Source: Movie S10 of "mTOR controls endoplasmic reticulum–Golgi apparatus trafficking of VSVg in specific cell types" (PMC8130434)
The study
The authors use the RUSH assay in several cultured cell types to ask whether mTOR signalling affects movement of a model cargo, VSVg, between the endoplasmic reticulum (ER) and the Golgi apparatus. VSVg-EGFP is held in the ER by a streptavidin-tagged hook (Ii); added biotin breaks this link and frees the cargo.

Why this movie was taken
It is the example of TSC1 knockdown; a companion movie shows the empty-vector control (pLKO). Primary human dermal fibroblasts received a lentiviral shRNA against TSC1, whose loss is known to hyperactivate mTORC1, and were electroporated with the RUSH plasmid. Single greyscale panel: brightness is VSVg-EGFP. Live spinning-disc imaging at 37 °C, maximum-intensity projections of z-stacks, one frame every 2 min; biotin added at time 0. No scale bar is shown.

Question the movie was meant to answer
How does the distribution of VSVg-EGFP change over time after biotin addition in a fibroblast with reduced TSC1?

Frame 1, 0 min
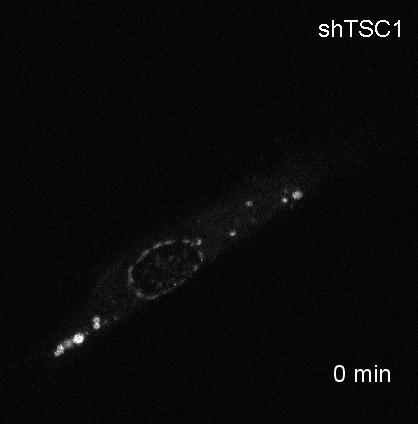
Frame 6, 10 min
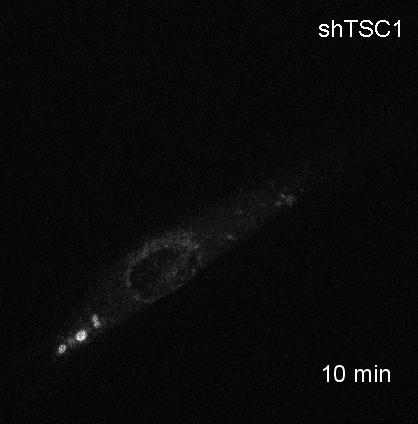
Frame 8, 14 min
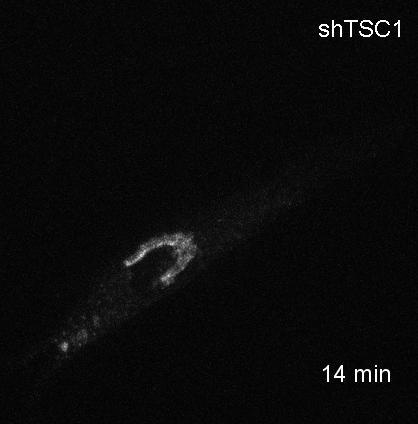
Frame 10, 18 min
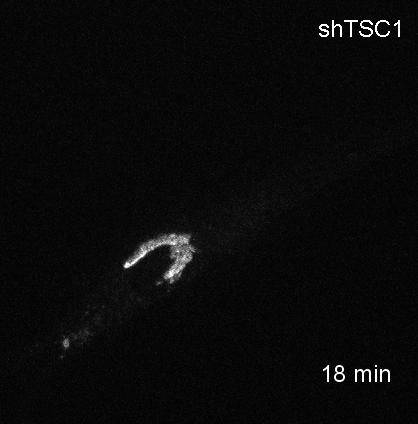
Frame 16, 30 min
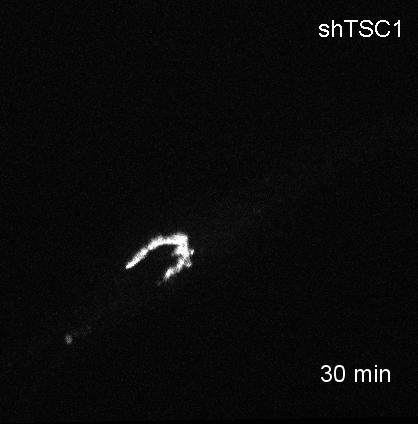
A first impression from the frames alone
Bodies disperse almost as the Golgi fills, so the lag looks like slow unlocking rather than slow transport. Seen: the nuclear envelope pattern barely changes to 6 min. Within the next few frames the envelope blurs, the bodies disperse and the ribbon appears (10-14 min). Inference: once cargo is free, ER exit and Golgi arrival take only a few minutes here, so most of the delay after biotin is probably release from the hook or aggregate melting. By the notes, ribbon to first puncta takes about 20 min here and about 22-24 min in the empty-vector cell, although its Golgi appears far later. If this holds, time to a visible Golgi mixes biotin entry and aggregate state with trafficking. Aggregate dispersal could then serve as an internal time zero for each cell.

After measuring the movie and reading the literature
Cargo waits, then unlocks as the Golgi fills
In one TSC1-depleted fibroblast the test protein stays locked in its starting places for about eight minutes after the release signal and then appears in the Golgi within a few minutes, which suggests, without proving it, that the early delay reflects slow unlocking, a known weakness of this assay.

The deciding tests could not be run: the movies contain no readout of biotin or hook, and there are too few cells to align on release. What follows rests on one TSC1-depleted cell, one untreated fibroblast, four movies of other appearance, and published stills.

The observation holds. In the TSC1-depleted fibroblast, cargo sits in bodies, the nuclear envelope and a dim reticular ER, and little changes for about 8 min after biotin. Then envelope signal outside the Golgi halves in one interval (42 to 21 grey levels, 8 to 10 min). Right-arm bodies halve at 6-11 min and left-arm bodies at 11-13 min, while the Golgi passes 10% of its gain at 10 min and 50% at about 15 min. Loss from bodies and envelope leads Golgi gain by 2-5 min. Drift is negligible and total signal flat to 12 min, so this is redistribution.

That the lag is unlocking is an inference, partly supported. For it, three of four movies without bodies start concentrating cargo at 2-4 min, so biotin delivery and ER exit can be fast in this set-up. Against it, the fourth waits about 10 min without bodies, and the diffuse ER barely rises before draining (its median not at all), so a freed pool in transit is not clearly seen. Half the starting ER signal is diffuse and also waits, so melting of bodies alone cannot set the lag. Once started, the Golgi takes about 11 min to fill (10-90%), so transport or continuing release still shapes time to peak.

Body dispersal is a poor single clock. In the untreated fibroblast, 11 of 15 bodies fall below half by 16 min, one at 18 min, and three outlast the Golgi peak at 26 min, one of them to the end. Envelope loss may serve better, but was measured in only one cell.

The paper noticed these structures and set them aside because they vanish before cargo reaches the Golgi. Both fibroblast movies show overlap instead. Both of its representative slow controls in the TSC1 comparisons, pLKO at 32 min and healthy control at 30 min, still hold cargo in bodies and envelope. The patient and control curves look shifted by about 10 min, but the knockdown curves also differ in slope, so a transport effect is not excluded.

The principle is known: in HeLa cells high hook expression delays export after biotin, and a permeant biotin ester synchronises it (PMC12708715). What remains new is the possible, untested bearing on the TSC1 result. Aligning many cells on envelope loss, or using the ester, would decide it.

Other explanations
1. Slow ER exit drains the bodies, so dispersal follows transport. For: Golgi gain starts almost with the loss (8-10 min); the diffuse-ER median does not rise. Against: NE halves while the Golgi is at about 10%; spreading of bodies in MOESM13 (1 of 1, by eye). Likelihood 0.25.
2. Biotin entry/hook occupancy versus aggregate melting within unlocking. Not separable. Cell-wide onset within about 5 min here and a 10 min lag in a body-free movie favour entry or occupancy; the 10 to >88 min spread among 15 bodies in MOESM13 shows a local factor as well. Entry/occupancy dominant 0.6.
3. TSC1 loss speeds transport after release. Not testable with one shTSC1 cell. Fig. 5d shift is near constant (about 9-11 min from 0.4 to 0.7, by eye), as delayed release would give; Fig. 4d has a growing shift (about 3 to 7 min) and a steeper shTSC1 rise, which speaks for an effect after release or a narrower spread of release times. Some post-release effect 0.5.
4. Artefact (drift, duplicates, bleaching) explaining 0-14 min: <0.03.

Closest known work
PMC12708715 (opened at passages) is nearest: in HeLa RUSH cells, high hook and cargo expression gives longer delays before ER export; 40 uM biotin gives strongly variable Golgi peak times, biotin methyl ester gives synchronous peaks near 20 min. Same: release causes lag and spread between cells. Left as new: the per-body timing in fibroblasts and the unproven bearing on the TSC1 result. PMC8130434 (source, opened): notes the structures and dismisses them. PMC7390636 (search opening only, not opened): synchronised release from ER exit sites, a different step. Searches 31-34, 36, 37 (titles and abstracts) found no paper aligning RUSH cells on body dispersal.

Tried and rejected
Drift, repeated frames and bleaching do not explain the change. NE spots beneath the ribbon were discarded because the Golgi fills the same pixels. 'All bodies disperse together' is rejected. Some MOESM13 body traces rise again when Golgi or puncta enter the window, so late values there are approximate; its total also falls from 914k to about 750k in the first 30 min (bleaching or loss), which could slightly shorten half-times. A sixth movie was refused; extra decoded folders seen in /data were left unread to respect the limit. The reader's 22-24 min interval in the pLKO cell is unverified. Curve shifts are by-eye readings.

